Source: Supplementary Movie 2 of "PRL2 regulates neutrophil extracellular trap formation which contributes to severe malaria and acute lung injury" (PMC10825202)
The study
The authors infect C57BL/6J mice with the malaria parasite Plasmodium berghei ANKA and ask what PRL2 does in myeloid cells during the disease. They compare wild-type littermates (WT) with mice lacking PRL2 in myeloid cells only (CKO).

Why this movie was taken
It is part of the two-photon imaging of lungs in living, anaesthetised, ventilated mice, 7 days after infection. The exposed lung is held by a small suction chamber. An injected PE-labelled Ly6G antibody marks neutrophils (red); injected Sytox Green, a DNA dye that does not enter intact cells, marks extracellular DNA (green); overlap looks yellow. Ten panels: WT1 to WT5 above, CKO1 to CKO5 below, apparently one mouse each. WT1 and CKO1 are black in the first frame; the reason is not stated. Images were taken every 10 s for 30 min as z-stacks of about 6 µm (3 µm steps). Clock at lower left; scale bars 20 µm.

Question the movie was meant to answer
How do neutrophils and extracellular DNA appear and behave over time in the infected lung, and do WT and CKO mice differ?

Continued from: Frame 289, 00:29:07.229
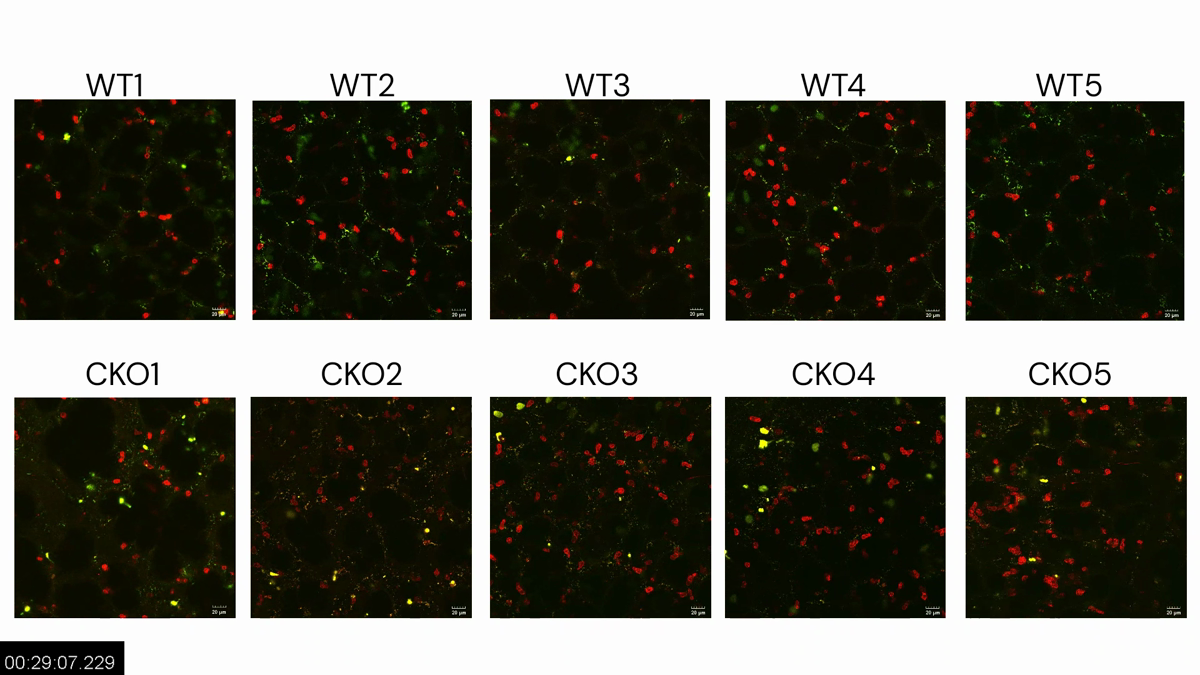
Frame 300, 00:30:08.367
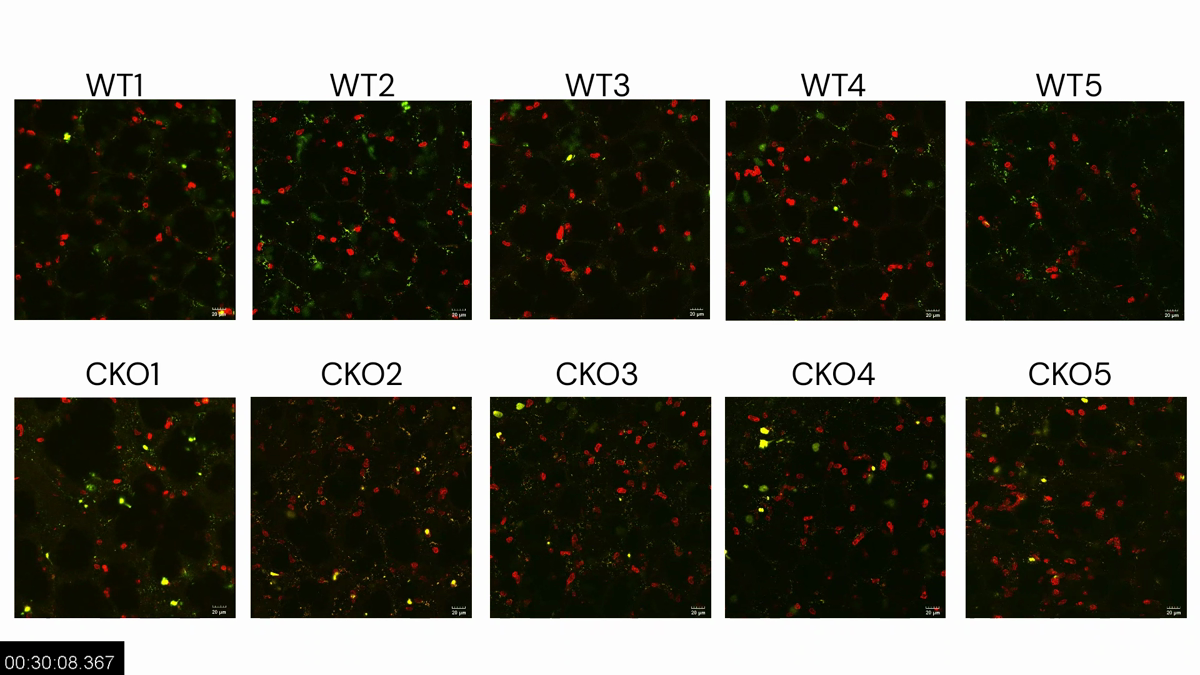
Neutrophil traffic ends the movie as it began, with cells pausing, queuing and leaving. WT3's elongated neutrophil, or at least its site, stays occupied throughout, and more cells collect against and below it by 30:08. A retained cell may narrow the capillary and slow those behind it, although a sticky vessel segment would do the same. WT4's lower knot breaks up while a short file forms in an upper side septum. WT5 has a row of neutrophils in its lower septa and a stretched neutrophil overlapping a Sytox-positive streak; this could be contact with wall-bound DNA or early leakage, and is too brief to call NET release. The whole WT5 field jumps in the final seconds, so late changes there may be tissue movement.

In CKO5 neutrophils stay massed against the small lower double-positive body, regrouping without leaving it, and another site against its neighbour also remains occupied, favouring adhesion or recruitment over a passing jam. CKO4's row scatters while its paired bodies stay anchored, and CKO1 gains a Sytox-bright body at a neighbouring site.

Over 30 minutes, both genotypes show mostly reversible retention, some lasting contacts, and mixed anchored and mobile DNA-positive material, without clear neutrophil DNA expulsion. Any PRL2 effect would need quantification across mice.

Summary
Neutrophils in the infected lung travel through a capillary mesh around air-filled alveoli, where narrow or adhesive segments, with changing flow, probably make them pause, queue and leave. Most positions turn over quickly: in nine of ten fields only 40 to 50% of Ly6G-positive area is still occupied after 30 seconds and 14 to 30% after two minutes (CKO2 was too dim to compare). WT3's edge group clears by about 6:42 and WT4's file beside its fixed body is gone by 28:36. A minority of sites stay occupied far longer in both genotypes: a WT1 neutrophil sits beside a double-positive body from about 18:25 to 27:04 and then leaves, and a CKO5 site against a double-positive body is occupied almost throughout.

Double-positive material varies. CKO4's pair is visible from the start and stays anchored, slowly brightening. WT4's 20 µm strand, joined to a neutrophil, curls, loses the cell by about 4:09 and is gone by 6:11. CKO1 gains a ragged Sytox patch at 7:43, after a passing body, and keeps it. WT3's large body holds its place for nearly 20 minutes, gives way by 20:27, squeezes roughly 100 µm, lodges for about four minutes and disappears by 25:33. No neutrophil visibly releases DNA, and individual cells could rarely be tracked.

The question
The movie answers the first part only partly: most neutrophils pause reversibly, some stay, and extracellular DNA signal appears as puncta, strands, patches and larger bodies, some anchored and some mobile. These are not proven NETs. Some are probably cells: CKO5's two upper bodies creep apart at a micrometre or two per minute, and lung macrophages are strongly autofluorescent (PMC7822748).

It does not settle the genotype comparison. CKO5 stays crowded, but CKO4 thins after the first minutes and WT4 matches it or exceeds it later. Ly6G-positive area about doubles in WT2 and WT5, and Sytox-positive area rises clearly in WT2, WT5, CKO1, CKO3 and CKO4. Dye accumulation, display settings and roughly one-minute depth shifts could affect this. Blinded counts, dwell times and Sytox-positive area per mouse are needed.

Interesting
1. WT3's body stretched and travelled between 19:57 and 21:59, picked up its trailing fragment by 24:32, then left. In CKO1 another passing body left a lasting Sytox patch. Pliable dead cells or chromatin may therefore move through lung capillaries, block them and shed DNA. I am confident of the movement and the patch, not of their identity. Labelled plasma, citrullinated histone staining and DNase would test this; DNase eased lung injury in DBA/2 mice with this parasite (PMC5142790) but did not alter lungs in C57BL/6 mice (PMC7449500).

2. CKO5's side site filled and thinned repeatedly, as at 7:43 and 18:55, then held a dense branched chain from about 24:32 to beyond 27:35. Vessel narrowing, endothelial adhesion, trapped infected red cells or neutrophil trains, which reduce capillary flow after kidney injury (PMC12077900), could explain it. I am confident of the accumulation, not of the cause. Fluorescent parasites, flow tracers and integrin blockade would help.

3. Contact with anchored material lasted seconds in WT3 but minutes in WT1, CKO1 and CKO5. Some bodies may be adhesive or sensed by neutrophils, others inert. I am fairly confident of the difference in occupancy, less that single cells stayed. Deeper stacks, a macrophage marker, a no-dye control and single-cell tracking would test this.

